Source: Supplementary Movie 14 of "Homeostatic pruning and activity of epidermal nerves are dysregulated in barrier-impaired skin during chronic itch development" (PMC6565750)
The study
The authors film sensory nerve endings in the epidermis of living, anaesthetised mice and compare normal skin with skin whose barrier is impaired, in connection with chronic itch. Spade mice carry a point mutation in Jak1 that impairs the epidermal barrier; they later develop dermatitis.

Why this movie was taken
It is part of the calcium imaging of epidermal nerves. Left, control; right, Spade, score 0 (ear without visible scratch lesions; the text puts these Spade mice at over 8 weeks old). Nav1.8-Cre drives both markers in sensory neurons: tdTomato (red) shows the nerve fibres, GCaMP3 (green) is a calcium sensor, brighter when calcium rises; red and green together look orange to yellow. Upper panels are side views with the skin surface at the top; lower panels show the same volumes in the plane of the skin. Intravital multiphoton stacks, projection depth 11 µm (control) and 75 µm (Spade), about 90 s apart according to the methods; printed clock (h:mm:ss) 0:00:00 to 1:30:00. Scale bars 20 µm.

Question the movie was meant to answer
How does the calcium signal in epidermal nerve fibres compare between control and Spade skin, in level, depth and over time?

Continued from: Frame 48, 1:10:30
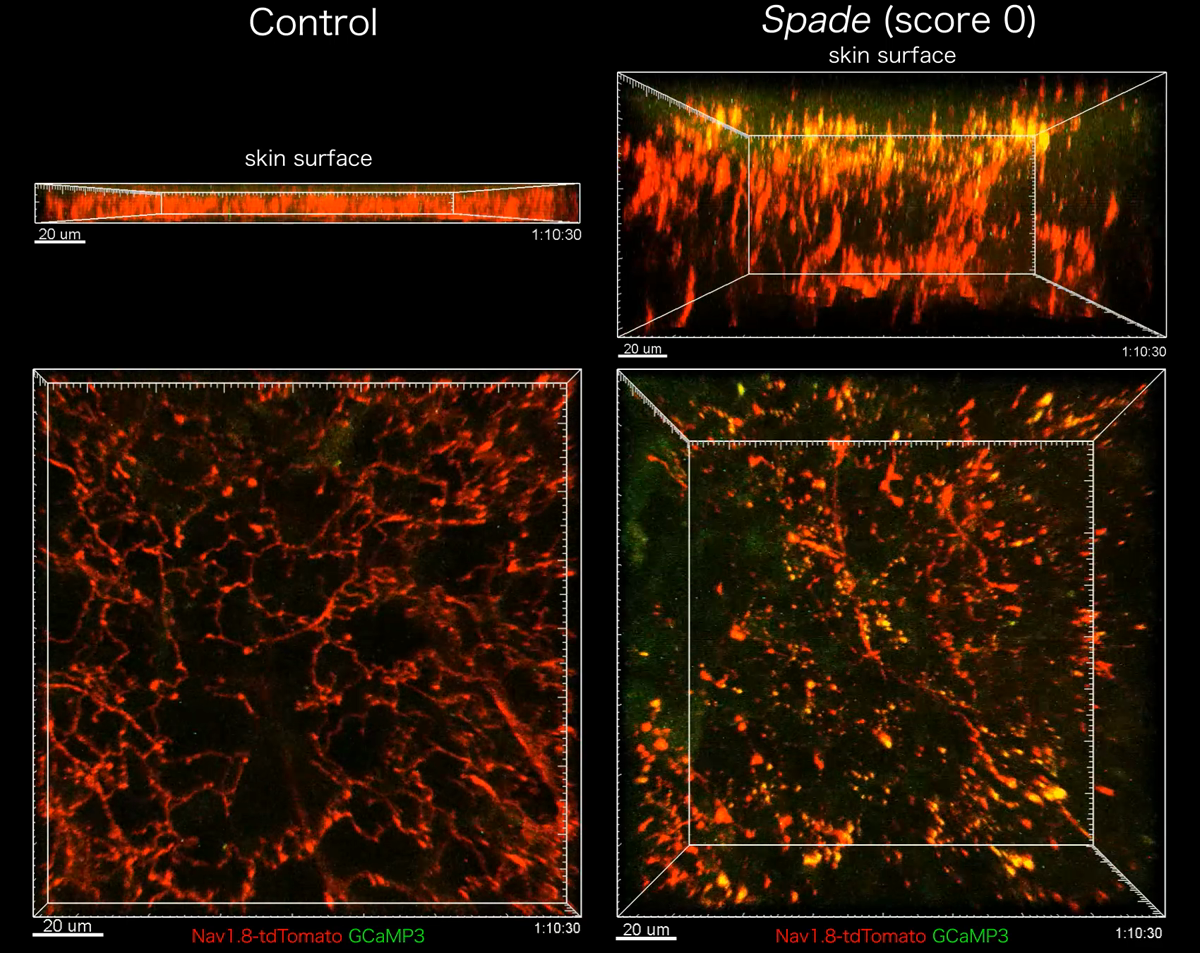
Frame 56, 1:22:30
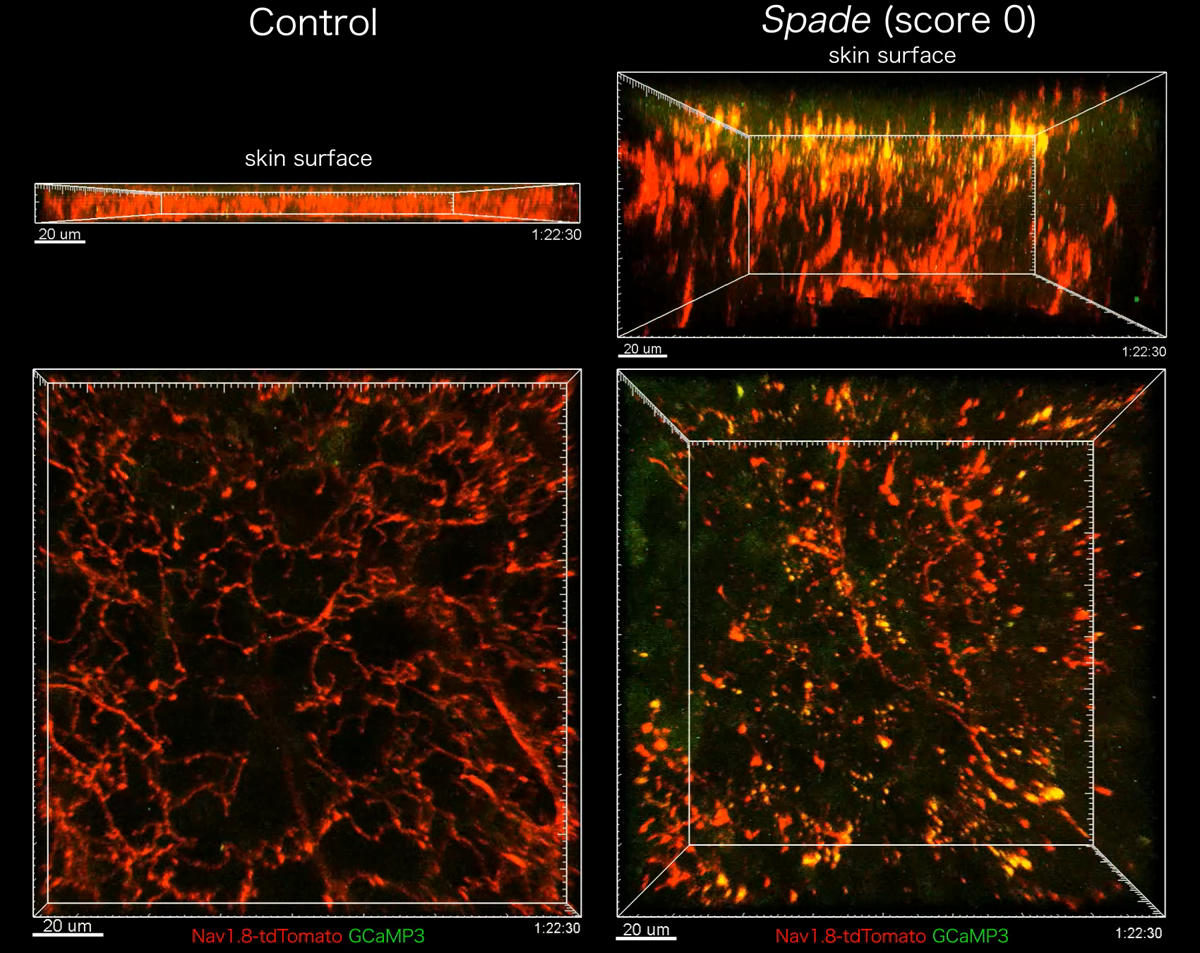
The Spade side branch reaches its strongest calcium pulse of the recording at 1:12:00. GCaMP3 rises by about 50 to 60% along the whole visible branch and is back at baseline one stack later. It then rises again from 1:15:00 to 1:18:00, staying up for three stacks before fading by 1:19:30. The trunk just below stays flat throughout. The pulses have grown from local spots to the whole branch, so either the local trigger is strengthening or the branch has become more excitable. The movie cannot show whether impulses leave the branch for the ganglion.

Elsewhere the superficial endings have held raised signal for more than 80 minutes, with the band near the surface in place and deeper shafts mainly tdTomato. Control endings keep their network with no comparable calcium rise.

On the other side of the trunk, the hooked process gradually loses its fork and becomes slim and nearly straight again, and the neighbouring branching fibre breaks into shorter pieces. The hook's return to a simpler form weakens my suggestion of lasting remodelling and fits reversible bending of a live terminal. Farther along, a beaded branch becomes easier to follow beside the trunk's distal fibre. No clear calcium change accompanies these shape changes.

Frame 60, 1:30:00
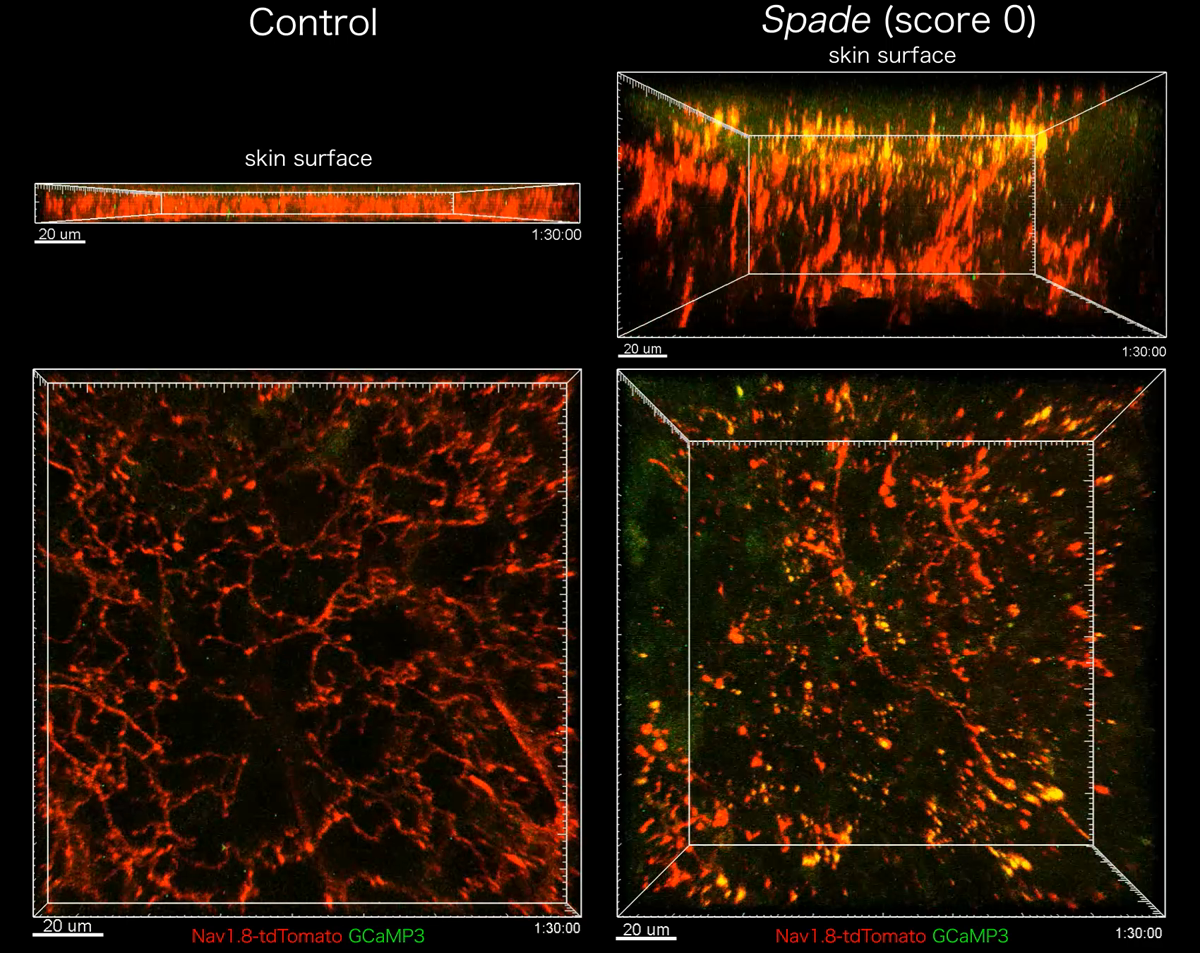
The Spade side branch falls quiet, with no pulse in the stacks from 1:24:00 to 1:30:00 comparable to the last series. At 1:30:00 its rounded tip is separated from the shaft by a gap. This could be the start of pruning, or a thin neck too faint to see; one stack, taken 3 minutes after the one before, cannot decide.

Other superficial Spade endings end the recording with signal still raised. About two thirds of the sites that were GCaMP3-bright at the start are still bright nearby, a fifth have lost more than half their signal, and almost all of the final bright sites were bright from the start. The GCaMP3-rich band therefore persists but gets sparser, in step with tdTomato. Deeper shafts remain mainly tdTomato, and control endings keep low calcium. A weakened barrier is a plausible cause of the difference, but the movie does not test leakage, and trapped calcium in fragments or locally higher sensor content could also keep sites bright.

The branching Spade fibre on the other side of the trunk rejoins into one long process by 1:27:00, so the pieces I described last time were not lasting breakage.

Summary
Nav1.8-positive sensory neurons send free endings among the keratinocytes, where channel opening lets calcium in and brightens GCaMP3. In normal epidermis, tight junctions are known to shield most of these endings. In control skin, a branched network within a thin 11 µm volume stayed almost purely tdTomato from 0:00:00 to 1:30:00, so calcium stayed low in this field. In Spade skin without scratch lesions, calcium signal took two forms. Superficial endings and beads carried strong GCaMP3 from the first frame, and about two thirds of those sites were still bright at the end. One side branch of the trunk pulsed instead, mostly at its tip at 0:15:00, 0:34:30, 0:42:00 and 0:54:00, then along its visible length at 1:04:30, 1:12:00 and 1:15:00 to 1:18:00, with tdTomato unchanged. The trunk below did not follow. Some steadily bright bead rows are probably fragmented fibres, as the study's Supplementary Movie 15 labels one of them. Mid-depth fibres grew sparser, but tdTomato coverage fell by about 40% in control too, so pruning is not shown. A weak barrier may drive the endings, but calcium trapped in fragments remains possible.

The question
The movie answers partly. For level, strong GCaMP3 covers about 5 to 6% of Spade fibre area in the plane view and 0.1% or less in control. At equal, mid-range tdTomato brightness, typical Spade fibres are about a quarter brighter in GCaMP3, so the difference lies mainly in a subset of bright sites; display scaling may differ between panels. For depth, the signal is concentrated near the Spade surface, and the pulsing branch appears to lie just beneath that band. The 11 µm control volume limits a depth-for-depth comparison, and scattering could exaggerate the gradient. For time, the superficial signal lasts from 0:00:00 to 1:30:00 while the side branch pulses every few minutes; 90 s sampling hides faster cycles. One field per condition and no barrier test leave generality, sensor content and cause open. Another control field (Supplementary Movie 12) shows local calcium rises in pruned endings, so normal endings are not always silent.

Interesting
The pulsing branch moves from tip-limited to whole-branch calcium rises over an hour and then falls quiet, and its tip separates from the shaft at 1:30:00. Supplementary Movie 15 shows the same branch and calls it an oscillation; there the gap closes and reopens. I am confident of the pulses, and unsure whether they report itch signalling or the approach of pruning. Fast line scans along branch and trunk, with ganglion recordings and a sodium-channel blocker, could separate these.

Steadily bright beads and the pulsing branch lie side by side. Detached fragments might hold calcium because they cannot pump it out; in cultured sensory axons, calcium rises before fragmentation [PMC8973397]. Local barrier gaps or neuron subtypes are alternatives. I am fairly sure of the contrast, less of its cause. Photobleaching one bead row, to test whether it is still joined to a fibre, together with a surface tracer, could decide.

A process on the other side of the trunk bent into a forked hook by 1:10:30 and straightened again by 1:22:30, with no clear calcium change, while neighbouring fibres held their places. Reversible bending of a live terminal is likely; my confidence is moderate. Imaging with labelled keratinocytes would show whether moving cells push it.

